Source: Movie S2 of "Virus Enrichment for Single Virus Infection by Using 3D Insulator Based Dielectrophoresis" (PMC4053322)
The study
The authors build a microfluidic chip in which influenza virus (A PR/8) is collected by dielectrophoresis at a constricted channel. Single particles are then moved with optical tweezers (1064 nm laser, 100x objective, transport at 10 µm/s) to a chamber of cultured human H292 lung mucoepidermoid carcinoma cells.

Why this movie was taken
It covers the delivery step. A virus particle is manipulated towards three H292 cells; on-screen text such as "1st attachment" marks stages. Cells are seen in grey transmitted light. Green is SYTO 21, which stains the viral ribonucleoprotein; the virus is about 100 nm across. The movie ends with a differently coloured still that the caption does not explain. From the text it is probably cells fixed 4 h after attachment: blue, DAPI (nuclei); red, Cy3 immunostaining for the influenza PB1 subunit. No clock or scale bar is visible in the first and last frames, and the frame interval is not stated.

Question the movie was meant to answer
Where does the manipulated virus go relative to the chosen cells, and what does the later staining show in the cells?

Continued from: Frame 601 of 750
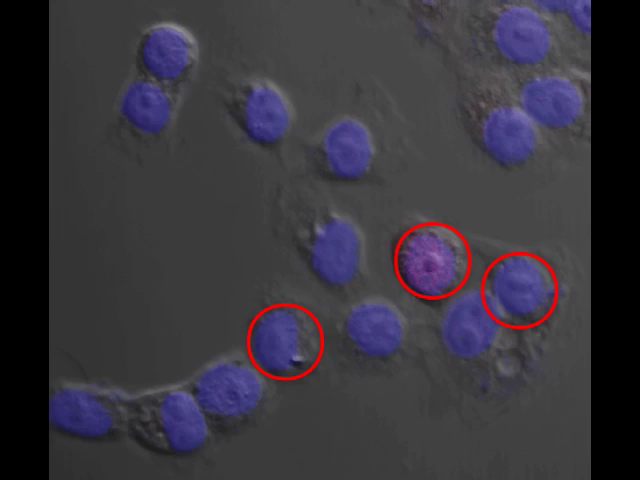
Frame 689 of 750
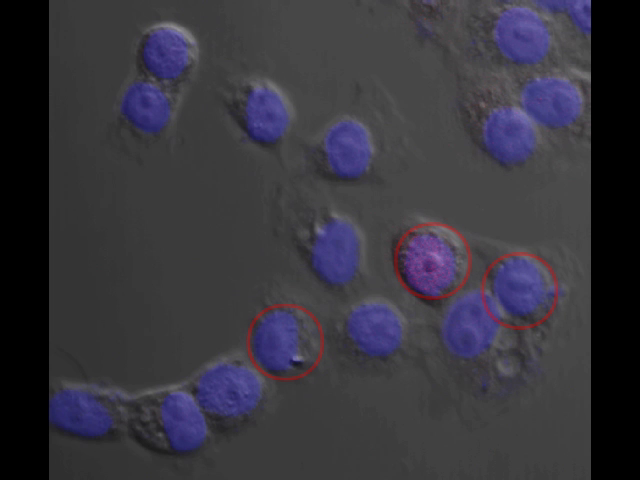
The H292 cells do not change, as expected of a fixed culture shown as a still: every DAPI-stained nucleus and the PB1 pattern stay the same while only the target circles fade. The PB1 signal persists as its circle dims, so it belongs to the nucleus and is not spill from the annotation.

In the middle target, PB1 remains almost wholly nuclear, with little in the surrounding cytoplasm. From other work, newly made PB1 gathers in the nucleus early in infection, and PB1-bearing ribonucleoproteins are exported later for assembly. This cell is therefore probably at a stage before substantial export, which fits the likely 4 h fixation. The PB1-poor nuclei nearby likewise fit an infection too young to have spread.

The tapered target's nucleus is flattened beside granular cytoplasm, perhaps pressed by vacuoles, but without PB1 this is no evidence of infection. An unchanging image cannot show why two targets stayed negative.

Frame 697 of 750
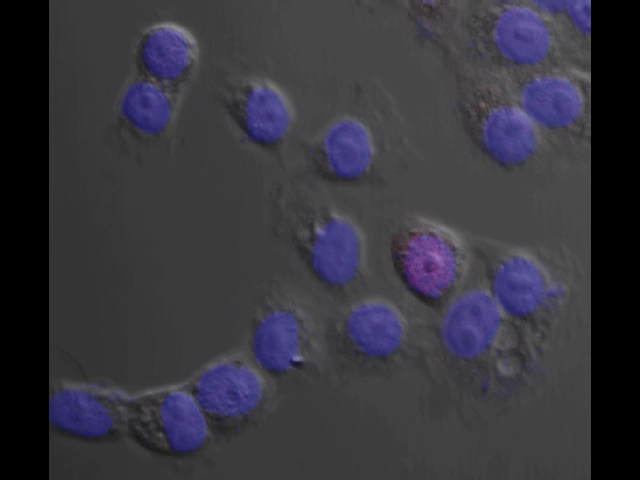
The fixed H292 cells do not change. Only the target circles disappear, uncovering the cytoplasm they had partly hidden. The middle target now shows faint, speckled PB1 signal in the granular cytoplasm along one flank of its nucleus, so my "almost wholly nuclear" was slightly too strong, although the nucleus still holds most of the signal. Because PB1 is made in the cytoplasm, this could be new protein awaiting import. However, the distant uncircled cells have a similar tint over granular cytoplasm without PB1-positive nuclei, so nonspecific antibody binding or autofluorescence is as likely. The nuclear signal therefore remains the safer evidence of infection.

With the circles gone, the other two targets still show no nuclear PB1 above their neighbours, so the annotation was not masking a weaker infection. Small DAPI-channel flecks lie at the outer edge of the last target and near its vacuoles, perhaps DNA-containing debris or autofluorescent granules. Without PB1, they do not indicate virus.

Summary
Influenza haemagglutinin binds sialic acids on the H292 surface. After uptake and fusion, viral ribonucleoproteins enter the nucleus and new PB1 is made (known from other work). Here, optical tweezers replace chance diffusion. No clock is shown, so times are frame numbers.

In frames 1–149, a SYTO 21 signal stays at the island cell with refractile bodies, probably the first target. Much the same island returns in frames 157–299, with a fleck still near that site. A second particle lies at the margin of the nucleolus-bearing cell (about 233–261), then moves off into the gap and is lost. In frames 301–449, the clearest particle holds its place while channel walls and then cells pass, so it travels relative to the chip to the tapered cell's free tip.

In frames 451–599, three circled cells mark the probable targets while the living culture spreads and remodels, uncircled cells included. From frame 601 to the end, the probably fixed culture shows strong nuclear PB1 in the middle target only, the nucleolus-bearing cell. That cell probably received an infectious genome and made new polymerase.

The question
The movie answers this partly. Transport is clear for the third particle, which reaches the tapered cell's tip (301–449). The first is probably at the refractile-body cell (1–149), and the recurring fleck there (237–299) favours binding, though a granule is possible. The second touches or nears the middle target but is last seen leaving its margin (265–285). Firm binding is unproven: in frames 443–447 the third particle stayed with the trap while the cell shifted slightly.

Later staining (601–697) shows nuclear PB1 in one of three targets, about six times a typical nucleus, and in no uncircled cell among about eighteen nuclei. This supports delivery-caused infection, although chance would place one positive cell among the targets about one time in six.

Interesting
1. Only the middle target became PB1-positive, although its particle was last seen moving away and the third was the best tracked. Incomplete genomes, which are common [PMC6684657], detachment, or G1-selective binding [PMC3715512] could explain the negatives; the positive cell may have been reached again, unseen. The difference is clear, the cause unknown. Test: repeat many deliveries with mock-trapped controls and a cell-cycle reporter, moving the stage after release to confirm binding, then stain PB1 and NP.

2. The tapered cell's tip stays near the trap while its body moves (169–177), then recoils as the second particle moves the same way (263–281). The laser probably pulled the protrusion, and a shared strand may have carried the particle; confidence is moderate for the pull, low for the strand. Test: switch the trap on and off beside the tip with and without virus, using a membrane label.

3. The third SYTO 21 signal travels with a small body visible in transmitted light, although one 100 nm virion should give little contrast. It may be an aggregate, meaning several genomes per delivery. Confidence is low, because an optical artefact is possible. Test: calibrate fluorescence against single virions, or deliver mixed differently labelled viruses.

